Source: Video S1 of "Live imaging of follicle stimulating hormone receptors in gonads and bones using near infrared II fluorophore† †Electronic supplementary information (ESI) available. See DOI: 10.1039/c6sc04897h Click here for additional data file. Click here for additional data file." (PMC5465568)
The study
The authors couple follicle stimulating hormone (FSH) to a small fluorophore, CH1055, that emits in the second near-infrared window (NIR-II, 1000-1700 nm; main emission peak 1055 nm). They inject the conjugate, FSH-CH, into live mice to test whether it can be used to image tissues carrying FSH receptors.

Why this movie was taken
It is the time-course recording for an adult female mouse given FSH-CH (12.5 µg in 200 µl) into the tail vein under the NIR-II camera. It is a single-panel, whole-body-type side view, chosen to focus on one ovary. The signal is NIR-II fluorescence from CH1055, shown on a black-red-yellow display; yellow is presumably brighter, but no colour key is given. The printed clock, presumably time after injection, reads 1.272 s in the first usable frame and 24 h in the last, so the movie is not evenly spaced in time. Many frames are repeats. The last frame has a dashed ellipse labelled "ovary" and a 2 mm scale bar. Other structures are not labelled in the two frames seen.

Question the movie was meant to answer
Where does the fluorescence appear after injection, and how does its distribution and brightness change over time?

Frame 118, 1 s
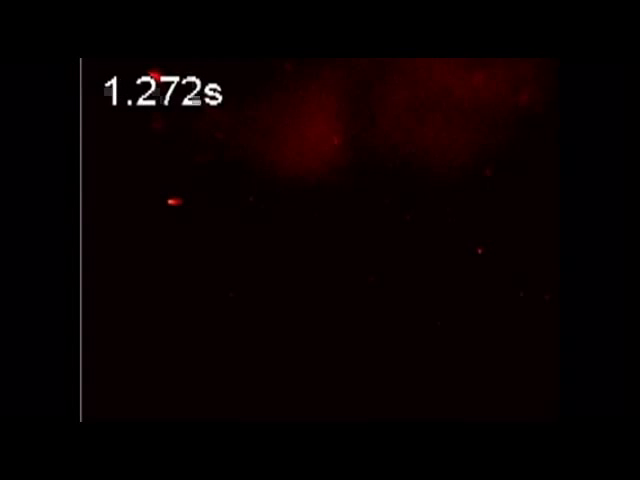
The system is a live female mouse being imaged as it receives FSH-CH, a fluorescent version of the pituitary hormone that drives follicle growth. In the ovary, granulosa cells lining the follicles carry the FSH receptor, a G-protein-coupled receptor. In other work, FSH binding raises cAMP in these cells, which supports their proliferation and their conversion of androgen to oestradiol, and the bound hormone can be internalised (PMC6225286). To reach them, a tail-vein dose must return to the heart, pass through the lungs, enter the arteries and leave ovarian capillaries. The experiment asks whether receptor-bearing tissue gathers and keeps the conjugate while blood, liver and kidney distribute and clear the rest. CH1055 reports only where dye is, so blood flow and clearance can light a tissue without any receptor binding.

At 1.272 s, the tissues show nothing that can be told apart from their own baseline: two faint, blurred patches glow along one edge of the imaged region, and most of the body is dark. Their softness fits weak native emission from deep tissue or gut contents. Dye on its first pass is possible but cannot be judged from a single moment, and neither organ can be named. No vessels or distinct ovary stand out, and a second is too short for appreciable receptor-driven accumulation. The isolated sharp specks are more likely contamination on the skin or fur, or detector artefacts, than labelled tissue.

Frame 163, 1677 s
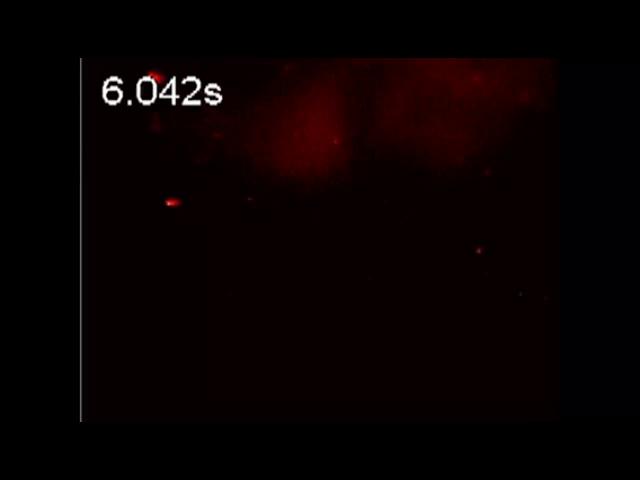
By 6.042 s on the printed clock, the conjugate has not produced a sustained rise in any tissue. The two diffuse patches keep their places, no vessel fills, and no ovary emerges. In mice, a tail-vein bolus usually reaches the lungs within seconds and then spreads through the arteries, so a visible first pass should brighten organs in sequence. The lack of any such sequence suggests the patches are pre-existing tissue or gut emission, with the bolus still on its way or too dilute to see.

What does vary is probably the animal breathing. The more intense of the two patches swells and brightens slightly at 2.862 and 4.452 s, then falls back, while the wider patch changes far less. A small speck on the flank shifts and blurs at those same moments and then returns. That shared movement suggests the abdominal wall and organs are being pushed by the diaphragm, rather than dye entering and leaving. It also places that speck on the animal, probably on its skin or fur.

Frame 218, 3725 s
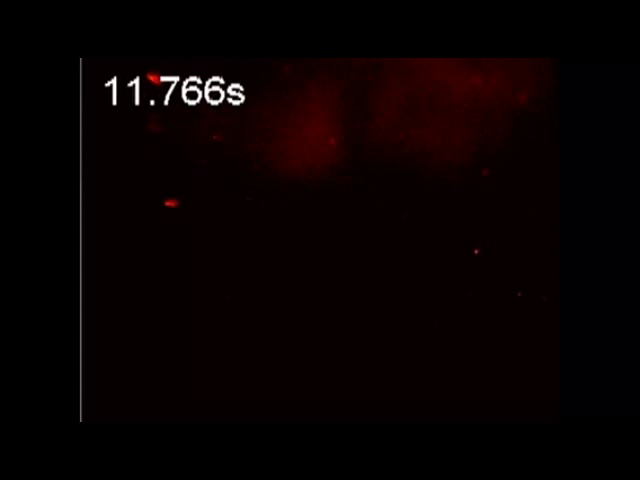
FSH-CH still shows no visible arrival in any tissue by 11.766 s: the two diffuse patches keep their places and end no brighter than they began, no vessel fills, and no ovary stands out. An adult mouse pumps roughly its whole blood volume in under ten seconds, so if the clock starts when the dose enters the vein, the conjugate should already have passed through the lungs and begun reaching the organs. "Still on its way" is therefore becoming less likely, unless the 200 µl was injected slowly or recording began before injection. Dilution below detection remains possible, and the steady patches still fit pre-existing tissue or gut emission.

The changes that do occur are brief and repeat. The more intense patch swells and brightens at about 7 s and again, more strongly, at about 10.5 s, and each time it has returned within a second. The flank speck shifts with these swellings. This repeats the earlier pattern and supports breathing, with the diaphragm pushing an organ toward the body wall, rather than uptake.

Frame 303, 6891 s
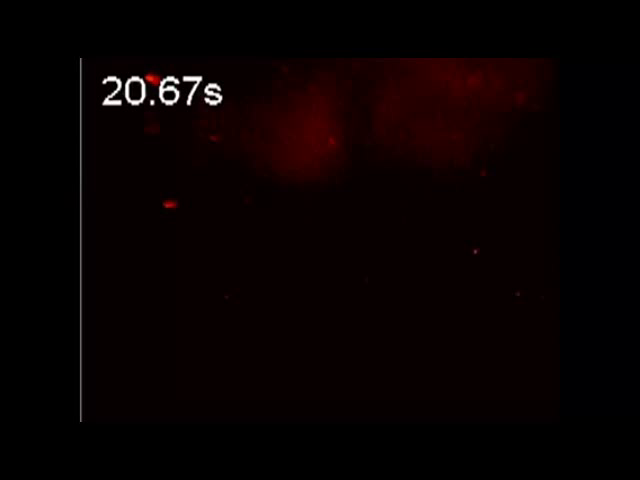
FSH-CH still produces no detectable filling of vessels or organs by 20.67 s. The two diffuse patches keep their places and return to the same baseline after each swelling, and no ovary emerges. A mouse's blood could make several circuits in this time, so a bolus given at clock zero should already be mixed through the circulation. A delayed or slow injection, or dye too dilute to detect through tissue, is now likelier than a dose simply in transit. This absence says nothing against FSH receptor binding, because the hormone must first reach the ovary and cross its capillaries.

The animal is probably breathing regularly under an otherwise steady signal. The more intense patch swells again and again, at about 13.0, 14.6, 15.9, 17.5 and 18.4 s, and the flank speck shifts and returns with it. The rhythm through the record so far fits one cycle about every 1.3 s, or roughly 45 breaths per minute, a slow rate that suggests anaesthesia, unless the breaths are faster than the camera can follow.

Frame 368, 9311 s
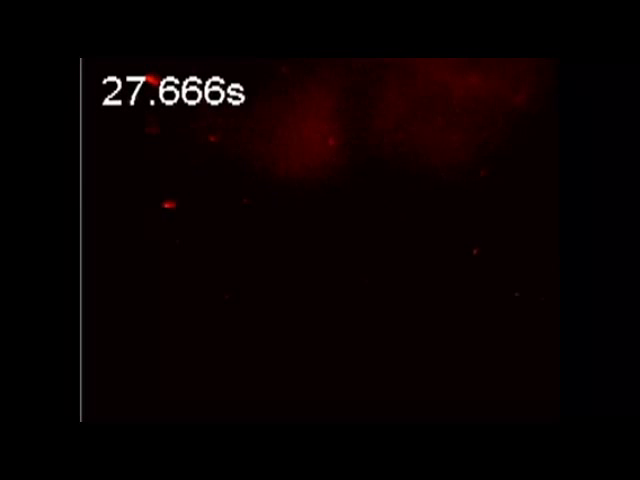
FSH-CH still causes no lasting rise in any vessel or organ by 27.666 s: both diffuse patches end about as bright as at 20.67 s, and no ovary emerges. This leaves a delayed or slow injection, or dye too dilute to detect through tissue, as the likelier explanations. Even after delivery, FSH is a glycoprotein of roughly 30 kDa that must cross capillary walls before it reaches granulosa cells, so receptor-driven retention would probably take minutes to hours to show.

The animal probably keeps breathing at the same slow rhythm, about 45 cycles per minute. The more intense patch swells and brightens at about 21.0, 22.3, 23.9, 24.8 and 26.4 s and recovers each time. The flank speck shifts with these swellings, while the neighbouring diffuse patch changes little and the brightest speck moves much less in step with them. Such uneven movement argues against illumination flicker or whole-body drift, and fits an organ near the diaphragm being pushed against the body wall.

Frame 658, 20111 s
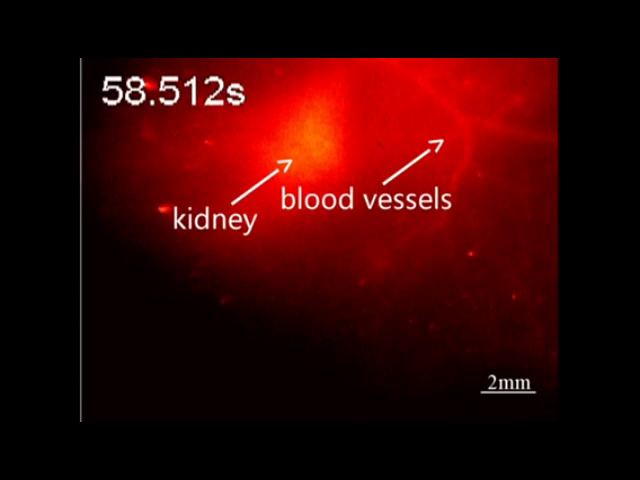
FSH-CH reaches the tissues abruptly at about 30.5 s on the printed clock and spreads through several of them within seconds. The flank around the wider diffuse patch fills first, reaching half of its plateau by about 31 s. It peaks near 34 s and then eases back by roughly a tenth, as tissue would when a bolus makes its first pass and then mixes into the blood. An oblique band alongside the kidney follows within a second. A small round spot about 5 mm from the kidney also lights at about 32 s. It is clearest near 34 s, about 1.4 times as bright as its surroundings, before the rising haze makes it hard to see. It is plausibly the ovary, and so fast a rise would report blood entering ovarian vessels, not receptor binding.

The labelled kidney fills more slowly, reaching half of its plateau at about 34 s, and outshines the flank from about 36 s. Its signal probably combines dye-filled blood with early filtration or tubular uptake, though these cannot be separated. Its peak at 53.742 s coincides with a breathing shift of the flank speck, so the later dimming need not be washout. Branching vessels emerge from 43.248 s and are clearest at 58.512 s. Their sharpness suggests a superficial position, probably in skin or body wall.

This abrupt arrival favours delayed delivery over excessive dilution, and the breathing-responsive patch is now identified as kidney.

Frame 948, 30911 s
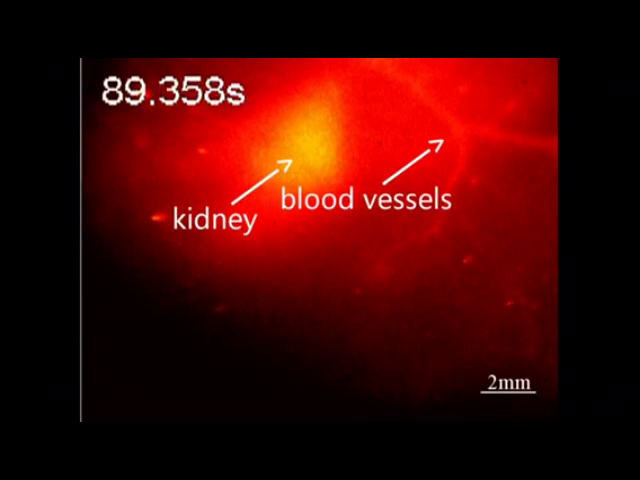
The kidney is gaining FSH-CH signal while the blood still carries it. Comparing moments when the skin specks are sharp and the animal seems to be between breaths, the kidney brightens from 58.512 to 79.182 s and again to 89.358 s. The moments when the specks blur (63.918, 73.776 and 84.588 s) also rise overall, so breathing explains the ups and downs but not the trend. This supports my earlier caution that the dimming after 53.742 s was not washout.

The superficial vessels stay visible, so circulating conjugate has not been exhausted. The kidney's gain probably reflects mixing of the dose plus filtration or early uptake by proximal tubule cells; other work shows the kidney helps clear FSH (PMC5510450). The surrounding flank also brightens, from dye in small vessels, leakage into tissue or light scattered from the kidney.

The spot that lit on the first pass, probably the ovary, is still faintly present near the end of a vessel branch. It brightens only in step with the tissue around it, staying 1.1 to 1.2 times as bright. That fits dye in blood and early leakage, with no sign yet of a selective gain from receptor binding.

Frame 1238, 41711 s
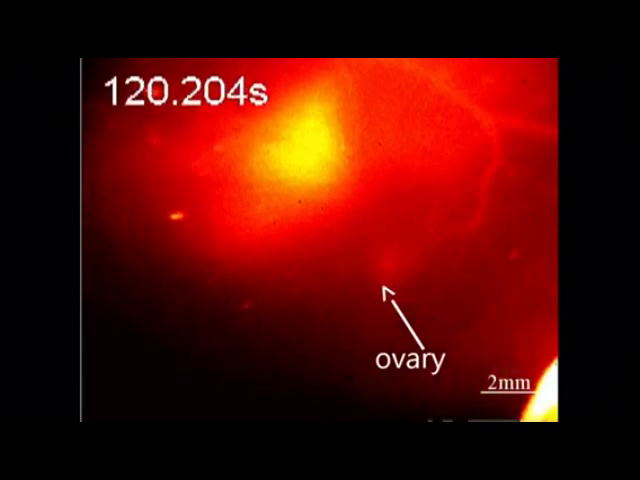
FSH-CH is in the ovary's blood supply: the ovary label falls on the soft spot that lit on the first pass, near the end of the branching vessel. It still glows only about 1.2 times as brightly as the tissue around it.

By 120.204 s the skin specks and vessels have slid roughly 0.9 to 1.8 mm, while the ovarian patch has moved only about 0.5 mm and the kidney about 0.2 mm. This confirms that the vessels are superficial and suggests the patch is a deeper organ, not part of a vessel. Its weak glow within two minutes, rising in step with its surroundings, fits dye in ovarian capillaries, perhaps with early leakage toward the follicles, but cannot show binding to granulosa-cell receptors.

The kidney gains only slightly, by less than a tenth, from 89.358 to 110.028 s. It and the flank then brighten at about 115 s as a saturated object, perhaps a hand or tool, appears beside the animal and the body wall is pushed. Stray light or repositioning may therefore explain that jump, and part of the ovary's clearer look, rather than faster uptake.

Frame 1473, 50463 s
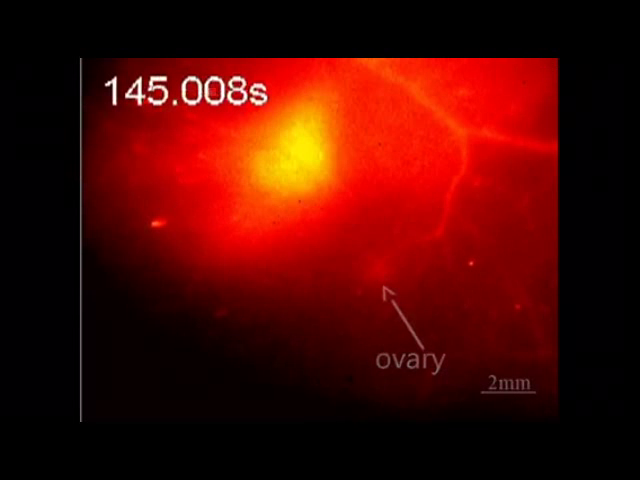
FSH-CH is still circulating, and the ovary keeps a faint signal, about 1.2 times its surroundings, without a clear selective gain through 145.008 s. The patch remains after the saturated object leaves by 124.656 s, so stray light from it cannot be the patch's only source. The ovary probably contains dye-filled capillary blood with some early leakage; receptor binding may have begun on granulosa cells, but retention would show only if the ovary stayed bright as the blood cleared.

As the object withdraws, the superficial vessels slide back by about 1.3 mm, while the ovarian patch moves only about 0.5 mm. This strengthens the case that the patch is deeper, although a faint vessel branch appears to run toward it. The vessels become crisper along with the skin specks, so better focus may explain their brightening, but they show no sign of emptying. The kidney fluctuates and ends no brighter than at 120.204 s, consistent with breathing over a near-steady balance of delivery, filtration and uptake.

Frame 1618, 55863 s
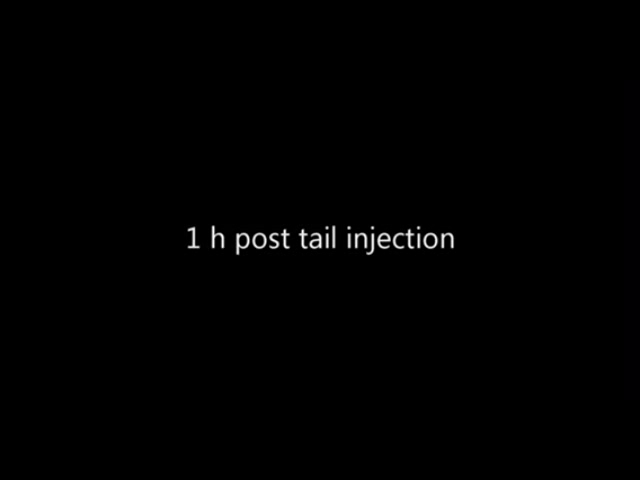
The mouse's tissues are not shown here: a title card moves the record from about two and a half minutes to 1 h after tail injection, so the darkness is not clearance of FSH-CH. How the ovary, kidney and blood changed during the missing time cannot be read from the movie.

An hour matters biologically because it gives a glycoprotein hormone time to leave ovarian capillaries, pass the follicle's basement membrane and reach FSH receptors on granulosa cells. In other work those cells can internalise bound FSH, while kidney and liver help remove the circulating hormone. If the ovary is retaining the conjugate, it should brighten, or hold its signal, relative to the superficial vessels when imaging resumes. If its earlier faint glow was mostly capillary blood, it should instead follow the vessels. Even a lasting ovarian signal could include leaked, unbound dye, and changed camera settings or positioning could confound brightness across the gap.

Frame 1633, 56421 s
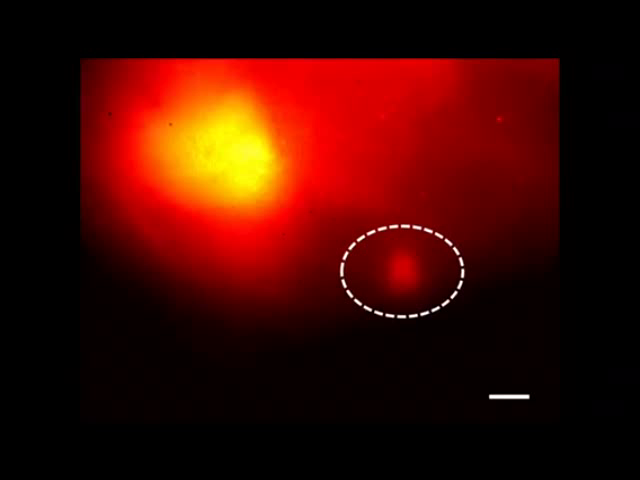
By 1 h, FSH-CH signal persists in the ovary while the superficial vessels are no longer distinguishable, the pattern expected if the ovary retains conjugate as the blood loses it. The circled ovary is now a discrete soft spot, about 1.5 by 2 mm if the scale bar is again 2 mm, which fits a mouse ovary. It is about 2.4 times as bright as the tissue 1.5 to 2 mm around it, against about 1.25 times at two and a half minutes. That ratio does not depend on overall brightness, so the ovary has gained on its surroundings and its present glow is unlikely to be only capillary blood. Granulosa cells have probably begun binding FSH-CH through their receptors and perhaps internalising it, but unbound dye in follicular or interstitial fluid could look the same.

The kidney, identified from its earlier label, remains by far the brightest organ, probably through filtration and proximal tubule uptake of conjugate or its fragments. The flank's diffuse glow probably combines leaked dye with scattered kidney light. That haze could hide vessels, so their disappearance does not prove blood clearance. The mouse or the optics have also changed across the gap, and less dye-filled blood over the ovary could account for part of its sharper contrast.

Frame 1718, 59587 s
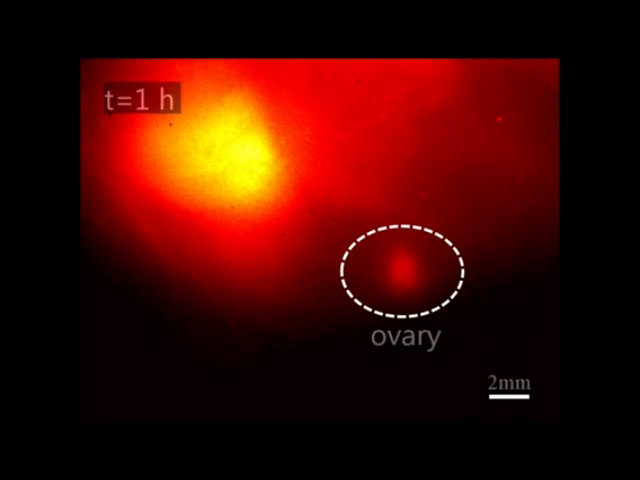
The mouse's tissues show no new change: the printed clock stays at 1 h, and the ovary, kidney and flank keep the same positions and brightness. Even the skin specks, which earlier shifted with breathing, stay fixed, so this is probably one held image. Its steadiness therefore cannot be counted as evidence that the ovary is retaining FSH-CH.

The scale label now confirms 2 mm, supporting my estimate of about 1.5 by 2 mm for the glowing ovary. At that size and blur, the signal cannot be assigned to granulosa cells rather than to dye in capillaries, follicular fluid or the tissue between follicles. Receptor binding remains a reasonable guess, and a later time point would test it: bound or internalised conjugate should outlast the diffuse flank glow, whereas freely diffusing dye should fade along with it.

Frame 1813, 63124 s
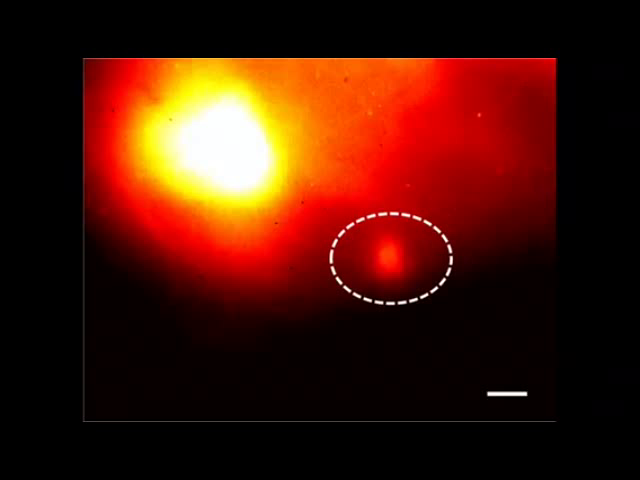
By 2 h, the ovary still holds a local store of FSH-CH, but it shows no gain that is its own. Its glow is about 1.5 times as bright as at 1 h, and the flank has risen by almost exactly the same factor, both beside the kidney and farther away. The ovary therefore stays about 2.4 times as bright as the tissue immediately around it at both times. Unlike tissues would hardly take up dye in such exact proportion, so a longer exposure or changed display scaling is the simplest explanation.

Relative to the flank, the ovary is holding steady between 1 and 2 h. Capture by receptors on granulosa cells could be balancing loss, or dye could be sitting in follicular or interstitial fluid and leaving at the same rate as its surroundings. The test I proposed is therefore undecided: the flank glow has not faded relative to the ovary, so outlasting it cannot yet be judged. The kidney has brightened into saturation, so its own change cannot be read. Superficial vessels remain indistinct, which is compatible with falling blood dye but could reflect haze.

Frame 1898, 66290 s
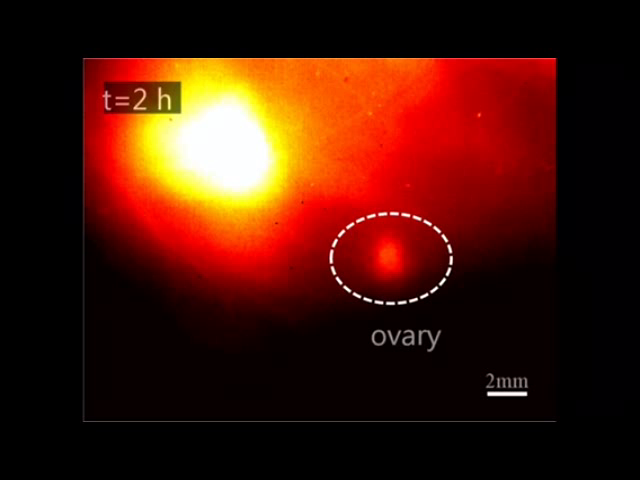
The mouse's tissues show no change here: the clock stays at 2 h, and the ovary, kidney, flank and even the skin specks hold position and brightness. This is probably one held image, so its steadiness is not evidence of FSH-CH retention.

The ovary's glow is separated from the kidney by dimmer tissue, so it is unlikely to be just the edge of scattered kidney light and probably marks a local store of dye. The spot is still about 1.5 by 2 mm, so the store has neither spread nor shrunk since 1 h. That fits capture by receptors on granulosa cells, but also dye confined in follicular fluid or ovarian capillaries.

The kidney's core is saturated, so its further uptake or clearance cannot be judged. The unsaturated ovary and flank make the better comparison, and so far they have kept the same proportion. Receptor-held or internalised conjugate should raise the ovary relative to the flank at later times.

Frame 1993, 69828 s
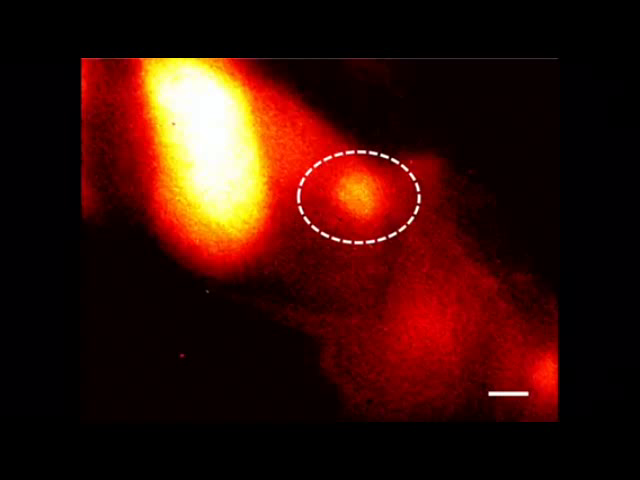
By 6 h, the ovary is probably holding FSH-CH better than much of the surrounding flank, as expected if receptors on granulosa cells have captured the hormone and perhaps drawn it inside. At 2 h, much of the flank matched or outshone the ovary. Now the ovary outshines the flank, whose glow has receded to reveal tissue borders. This leans toward retention in the test I proposed, because freely diffusing dye should fade with its surroundings. The support is partial: the ovary is about twice as bright as the tissue immediately around it, no better than the 2.4-fold seen at 2 h.

Grainier signal suggests the display has been stretched, and the mouse has been repositioned, so the ovary's brightness alone does not prove it gained dye. A shallower ovary could also look brighter and larger (about 2 mm across at half height if the unlabelled bar is 2 mm). Trapping in follicular fluid remains possible without a receptor-blocking control.

The kidney now shows an elongated outline and stays saturated, consistent with tubular retention of conjugate or fragments. Weaker signal farther along the body comes from organs that cannot be identified here.

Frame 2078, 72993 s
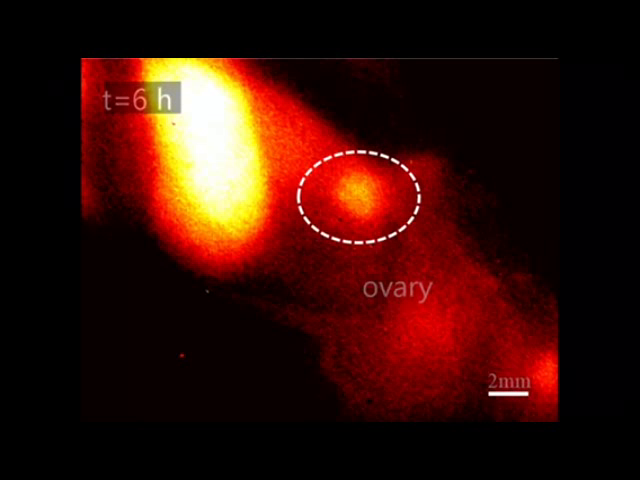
The mouse's tissues show no new change: the clock reads 6 h throughout, and ovary, kidney and flank keep their positions and brightness. This is probably one held image, so its steadiness adds no evidence of FSH-CH retention.

The 2 mm label confirms my size estimates. The ovary's glow is about 2 to 2.5 mm across, plausible for a mouse ovary blurred by overlying tissue, and still too coarse to separate granulosa cells from follicular fluid or capillaries. The kidney's glow is about 5 to 6 mm wide and over 10 mm long, reasonable for a mouse kidney with a scattered halo.

My last note needs one qualification: the flank beside the kidney remains fairly bright, so its glow has receded unevenly. That strip fades away from the kidney, as scattered light would, whereas the ovary rises to its own peak, supporting a local store of dye. Receptor binding with internalisation remains a likely cause, but is not proven.

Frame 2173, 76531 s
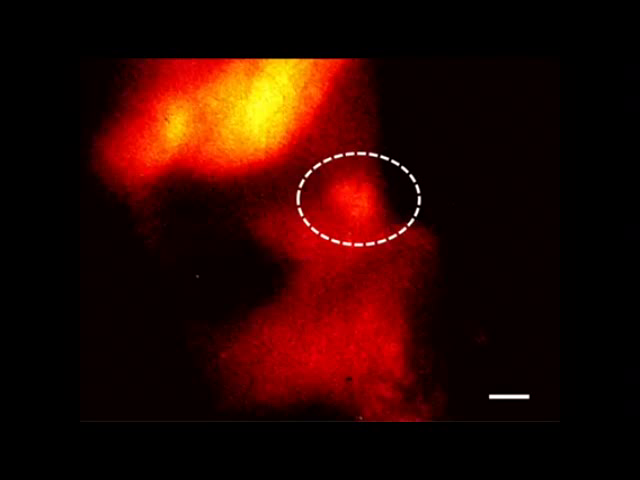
By 12 h, the ovary still holds a local store of FSH-CH, but that store has probably begun to shrink. The circled ovary remains a spot about 2 mm wide, if the bar is still 2 mm, yet it is dimmer and stands out less from neighbouring tissue than at 6 h. In other work, granulosa cells internalise FSH with its receptor, then recycle some and send some to lysosomes. Degradation, dissociation or drainage of unbound dye could each lower the signal.

The brightest organ, probably the kidney, is no longer saturated, consistent with loss of retained conjugate or fragments. It now has two peaks, so a second organ may overlap it. Tissue farther along the body has not dimmed in parallel, so a uniform display change alone does not explain the pattern. However, the mouse has been repositioned, and altered depth could dim the ovary too. Retention therefore looks real but partial, and receptor binding remains unproven.

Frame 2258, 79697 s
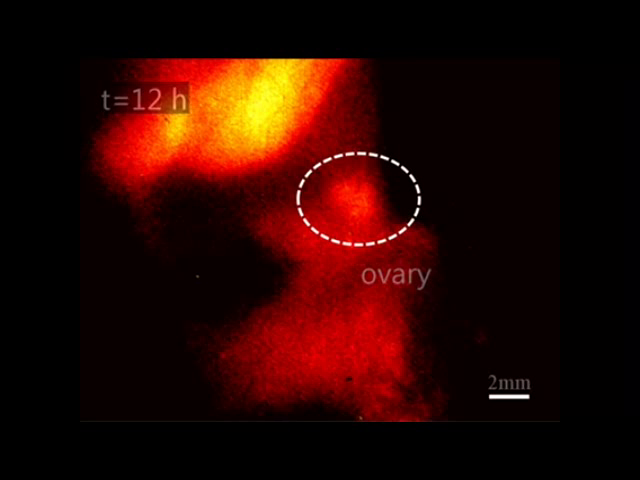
The mouse's tissues show no new change: the clock stays at 12 h, and the ovary, kidney region and tissue farther along the body keep their positions and brightness. This is probably one held image, so it says nothing about how fast the ovary is losing FSH-CH.

The 2 mm label confirms an ovarian spot roughly 2 mm wide. Its peak lies about 7 mm from that of the probable kidney, with much dimmer tissue between, so scattered kidney light is unlikely to create it. Conjugate held by granulosa-cell receptors or taken inside those cells could explain this lasting local store, as could dye trapped in follicular fluid.

A loss of dye from the kidney remains uncertain. Its core is at about four fifths of the display range, clearly below the earlier saturation, but the organ runs off the imaged region and the mouse has been turned, so a different part at a different depth may be in view. If the ovary is clearing bound hormone, its contrast with neighbouring tissue should fall further at a later time.

